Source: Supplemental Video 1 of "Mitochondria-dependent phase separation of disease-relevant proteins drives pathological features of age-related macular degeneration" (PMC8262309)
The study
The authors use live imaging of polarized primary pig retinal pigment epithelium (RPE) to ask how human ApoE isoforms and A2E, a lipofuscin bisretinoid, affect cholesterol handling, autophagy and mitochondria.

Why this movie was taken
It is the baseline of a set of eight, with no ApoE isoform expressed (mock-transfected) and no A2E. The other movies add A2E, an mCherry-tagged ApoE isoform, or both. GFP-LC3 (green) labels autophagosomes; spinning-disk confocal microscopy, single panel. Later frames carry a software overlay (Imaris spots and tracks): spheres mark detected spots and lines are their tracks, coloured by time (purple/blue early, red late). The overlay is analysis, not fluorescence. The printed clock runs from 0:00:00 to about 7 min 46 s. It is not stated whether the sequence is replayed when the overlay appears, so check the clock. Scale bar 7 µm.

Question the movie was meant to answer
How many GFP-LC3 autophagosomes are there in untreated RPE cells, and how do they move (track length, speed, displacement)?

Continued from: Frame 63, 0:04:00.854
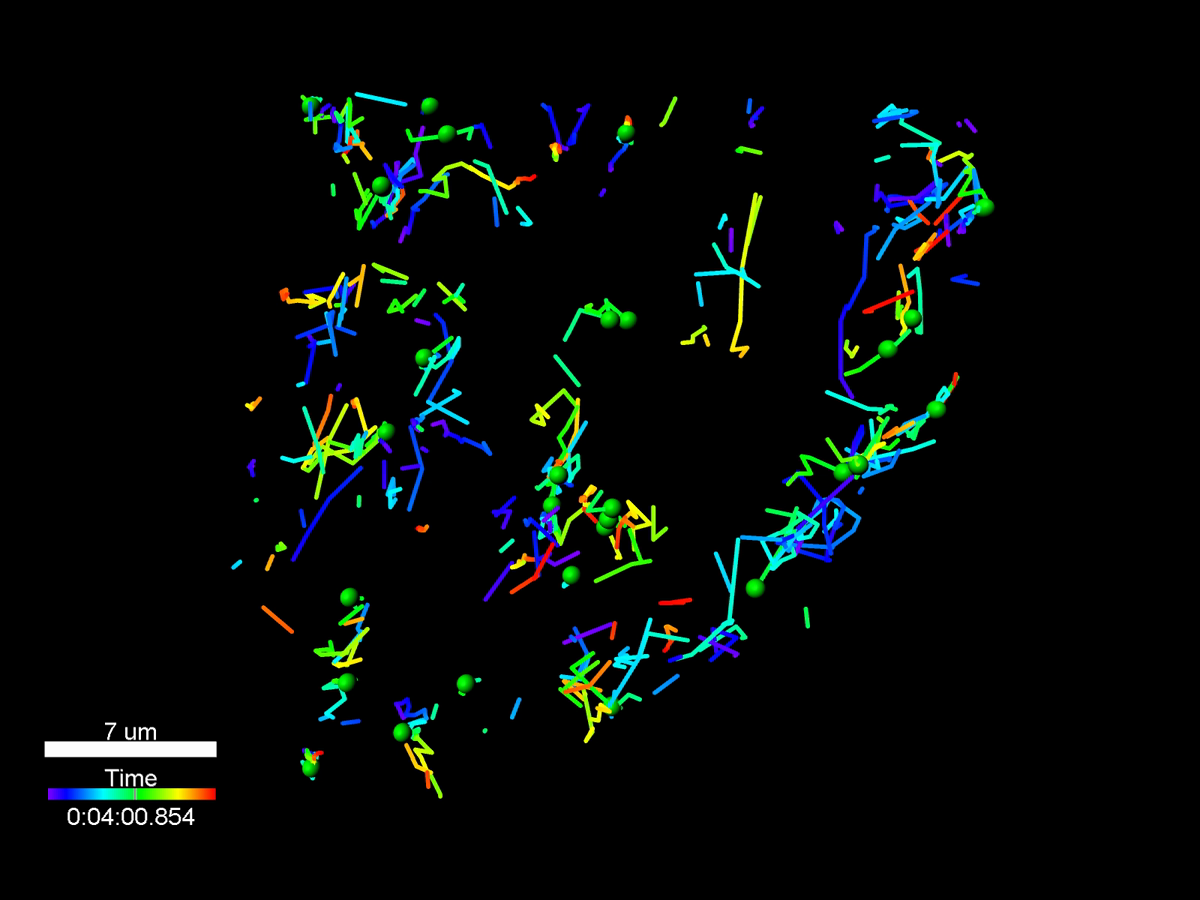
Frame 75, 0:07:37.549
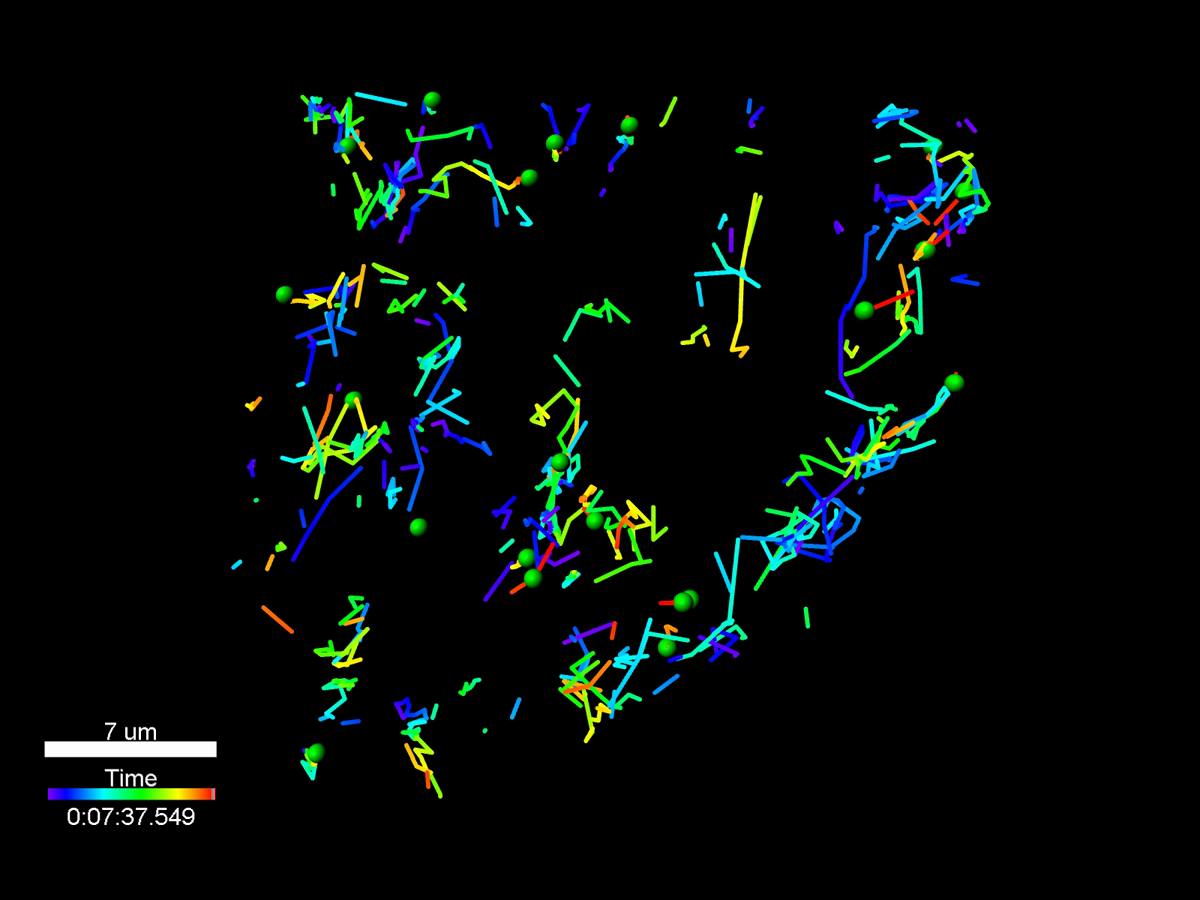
The untreated RPE cell keeps its basal pattern to the end: most autophagosomes wander locally and a few make directed runs. In the clearest case, a vesicle creeps under a micrometre one way between 5:31 and 5:49, then turns and covers about 5 µm the other way by 6:07, roughly 0.28 µm/s, before slowing to about 1 µm over the next 18 seconds. A reversal followed by a near-straight run fits opposing motors on one microtubule, then a pause. By 6:43 the vesicle is undetected, through acidification or loss of focus.

One vesicle just below the upper lateral cluster moves about 2 µm further away by 4:37, then lingers, strengthening the case that vesicles leave the cluster as well as enter. The lower part of the oblique band carries no late tracks, so traffic there fades even if the route persists.

The corner autophagosome stays within about a micrometre, again suggesting tethering. Its neighbour drifts over a micrometre, is undetected at 6:43 and 7:01, and a spot is back within half a micrometre of its 6:25 site at 7:19, so its absence was probably a lapse of detection. Spots fall from 28 to about 20, but this replays the same data, so it does not independently confirm a decline.

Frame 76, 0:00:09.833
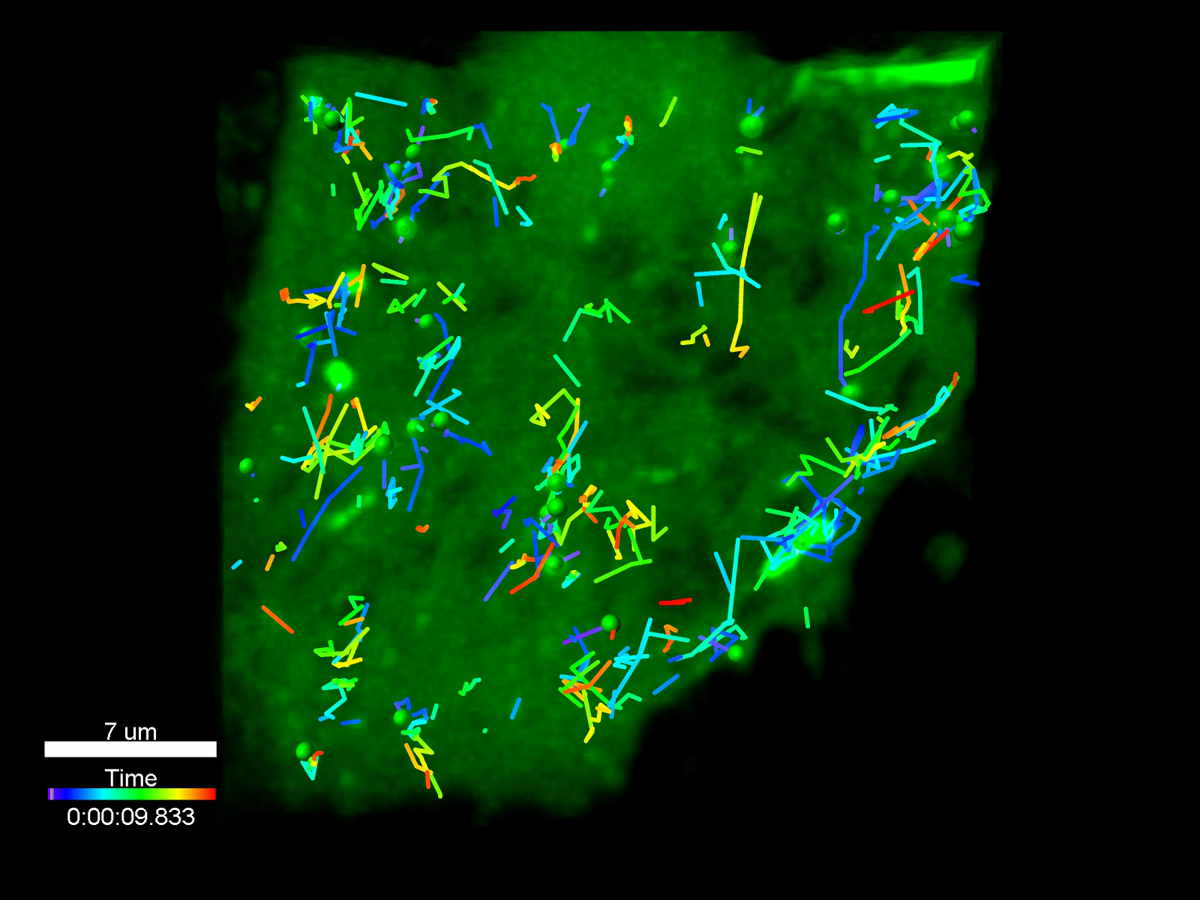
The untreated RPE cell is at the start of the same recording again, now with LC3 fluorescence and tracks superimposed, so the traffic can be placed in the cell. The oblique band follows the cell's lower margin and passes through the bright, elongated LC3 cluster there. What I called a shared route therefore probably mixes movement along the cell edge with the cluster's dispersal, and touching bodies invite identity swaps.

The bar at the upper edge carries no track, consistent with an aggregate that was not analysed. The sparsely tracked centre contains mottled LC3 and small dark patches rather than one obvious large organelle, weakening that explanation. A few faint puncta there have no visible sphere, and neither does one of the brightest, roughly 1.5 µm LC3 bodies near the side margin, although it gains one at 0:29. The software can therefore miss large bright bodies as well as dim ones, perhaps because it expects a fixed vesicle size, although the fluorescence rendering can also hide spheres.

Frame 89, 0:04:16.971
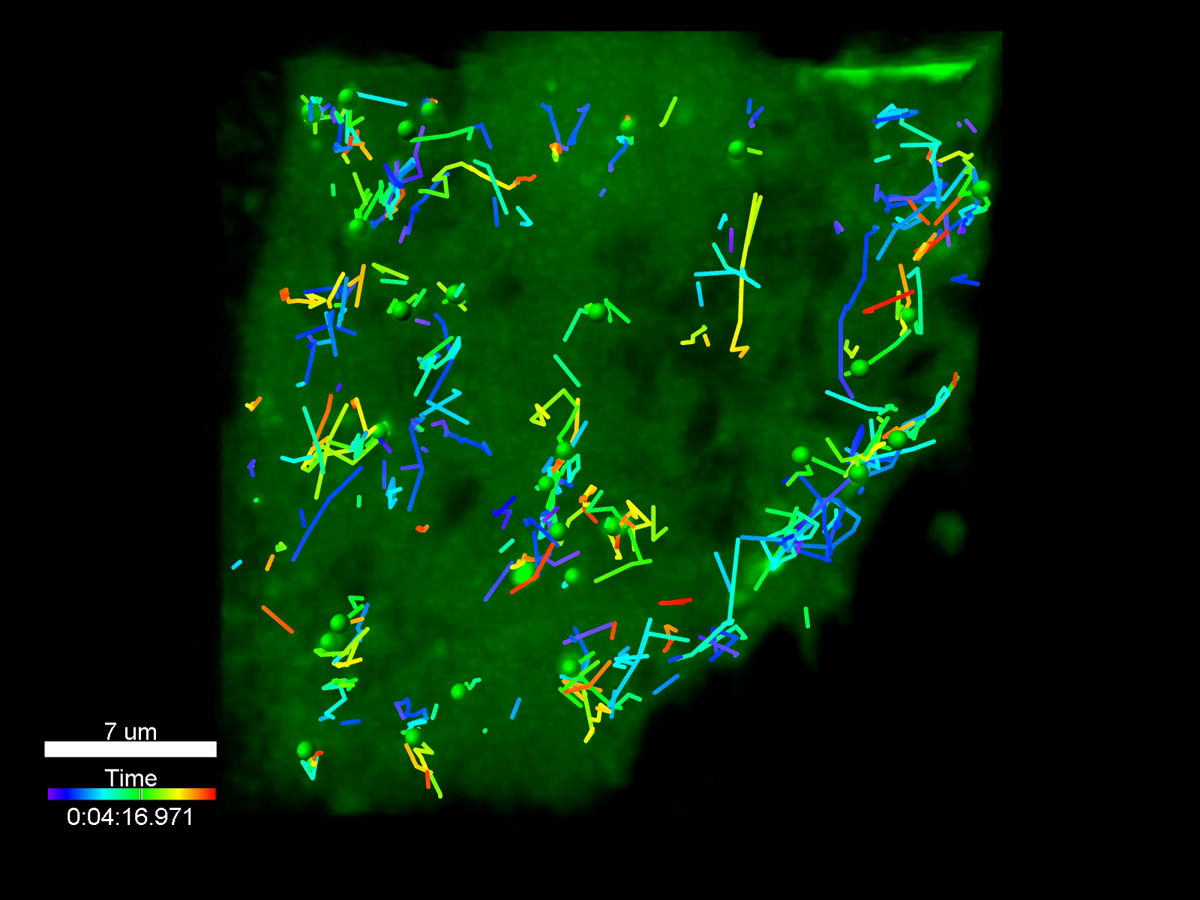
The untreated RPE cell disperses its large marginal LC3 cluster along the cell edge, back and forth rather than one way. The brightest part shifts nearly 3 µm up the margin by 1:26, then returns near its starting place by 2:23. It fades to a faint patch by 4:17, about a quarter of its early area, with a few spots further up the edge, as expected if vesicles leave singly.

Bright lobed LC3 bodies appear elsewhere for a frame or two. One in the left mid-cell at 2:23 carries about four spheres on its lobes yet has no obvious matching long track, so a brief event, perhaps one vesicle on a fast run, can be counted several times and still be missed by the tracks. The large body at the lower margin lies about 2.5 µm nearer the cluster at 3:01 than at 2:23, if it is the same one, and is back down the margin by 3:20. Such two-way movement leaves open whether it came from the cluster.

An elongated dark patch about 2 µm long persists near the sparsely tracked centre from 2:23, possibly a melanosome or vacuole. The detected count is again about 29.

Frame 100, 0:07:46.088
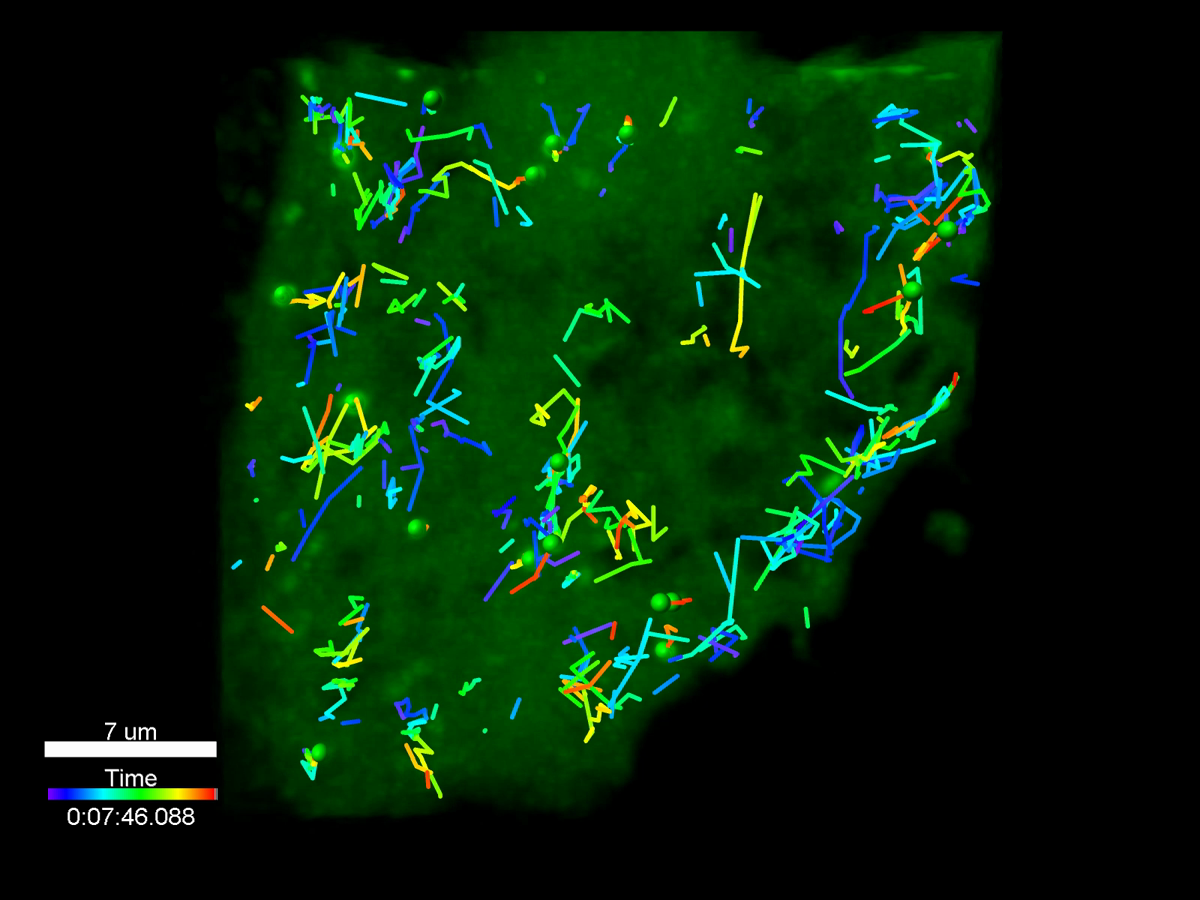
The untreated RPE cell ends with most autophagosomes wandering locally and a few running far, but fewer detectable ones: about 29 fall to roughly 16-18. The vesicle on the nearly straight track first moves up it by about 2 µm, reaching the upper end at 5:33, then reverses: it is halfway down at 5:52, at the lower end by 6:11 and still there at 6:30. Because it was still at the upper end in the time point labelled 5:49, and time points come about 9.5 s apart, the 6.5 µm descent averages roughly 0.23 µm/s, with a fastest step near 0.3 µm/s. Reversal, run and pause suit opposing motors on a microtubule.

The large mid-cell LC3 bodies persist in place without shrinking once overlapping neighbours are set aside. One that looked double at 6:11 is single by 6:49 and has a companion again by 7:08, as expected if a smaller vesicle moves off and another arrives. The haze and the upper-edge bar fade over the same period, so bleaching probably contributes to the falling count.

Elongated LC3 bodies flare briefly at several sites without matching long tracks, so the tracks probably under-report fast or short-lived events.

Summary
In the untreated RPE cell, most GFP-LC3 stays soluble, and a modest pool of LC3 puncta, probably autophagosomes, is scattered through the cytoplasm (0:00). In autophagy generally, these vesicles carry cargo along microtubules to lysosomes. The recording covers about 7 min 46 s, apparently one time point every 9.5 s, shown four times: fluorescence, spots, spots with tracks, then everything together.

Most vesicles wander within 1-3 µm, probably held by tethers, opposing motors or crowding. A few run, in stop-and-go fashion: one climbs to the upper lateral cluster by 1:18 in two 3 µm advances separated by a pause, and another reverses at about 5:49, covers 6.5 µm by 6:11, then pauses. A bright cluster at the lower margin shifts back and forth along the cell edge and has mostly dispersed by 4:17. Detected numbers fluctuate around 30 and fall late. The haze fades steadily by nearly a quarter, and haze and puncta also fade in the A2E movie of this set, so bleaching probably explains part of that fall. Neither formation nor lysosomal fusion was directly observed.

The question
The movie answers partly. The software marks about 33 autophagosomes in the imaged part of the cell at 0:05.771, 28-37 through the first four minutes, and about 20 at 7:37.549 (16-18 visible at 7:46.088). These counts err both ways: a fast vesicle can be marked several times (four spots at 5:37), while some large bright bodies get one mark or none. The tracks (0:06.102, 7:37.549) show a mostly local population: displacement is usually 1-3 µm and shorter than the path travelled, while the few longest runs reach 6-7 µm. In the second half, the typical vesicle shifts only about 0.25 µm between time points, roughly 0.03 µm/s; linking nearest neighbours biases this low. The two timed runs averaged roughly 0.1 and 0.23 µm/s, with steps up to 0.3 µm/s. Microtubules in RPE run largely apical to basal (PMC8930850), so movement in depth is probably missed from above. Fragmented tracks, identity swaps, sparse sampling and a single cell limit precision, and comparison with ApoE or A2E needs the other movies.

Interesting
1. The marginal LC3 cluster moves along the cell edge and disperses. It could be autophagosomes held by cortical actin or microtubules and then released. I am confident of the dispersal, not of its cause. Labelling actin and microtubules, then disrupting each, would test this.

2. Some autophagosomes barely move for minutes: one in the lower corner stays within about a micrometre throughout, and large mid-cell bodies persist late without shrinking. A neighbour that vanished by 6:43 probably came back by 7:14, so loss of focus fits better than acidification. Stationary sites might still be where autophagosomes meet lysosomes, but nothing here shows it; my confidence is low. Tandem mCherry-GFP-LC3 with a lysosome marker, with and without bafilomycin, would test this.

3. Elongated or beaded LC3 bodies appear for a frame or two, often without matching tracks. The clearest is a chain of seven or eight regular beads over 4 µm long at 1:15; a 3-4 µm streak at 5:39 is another. I favour single vesicles on fast runs caught at successive focal planes, which would mean speeds of at least about 0.4 µm/s, faster than any timed track; short-lived tubules are the alternative. My confidence is moderate. Faster single-plane imaging and microtubule depolymerization would help decide, and would show how far tracking underestimates speed.

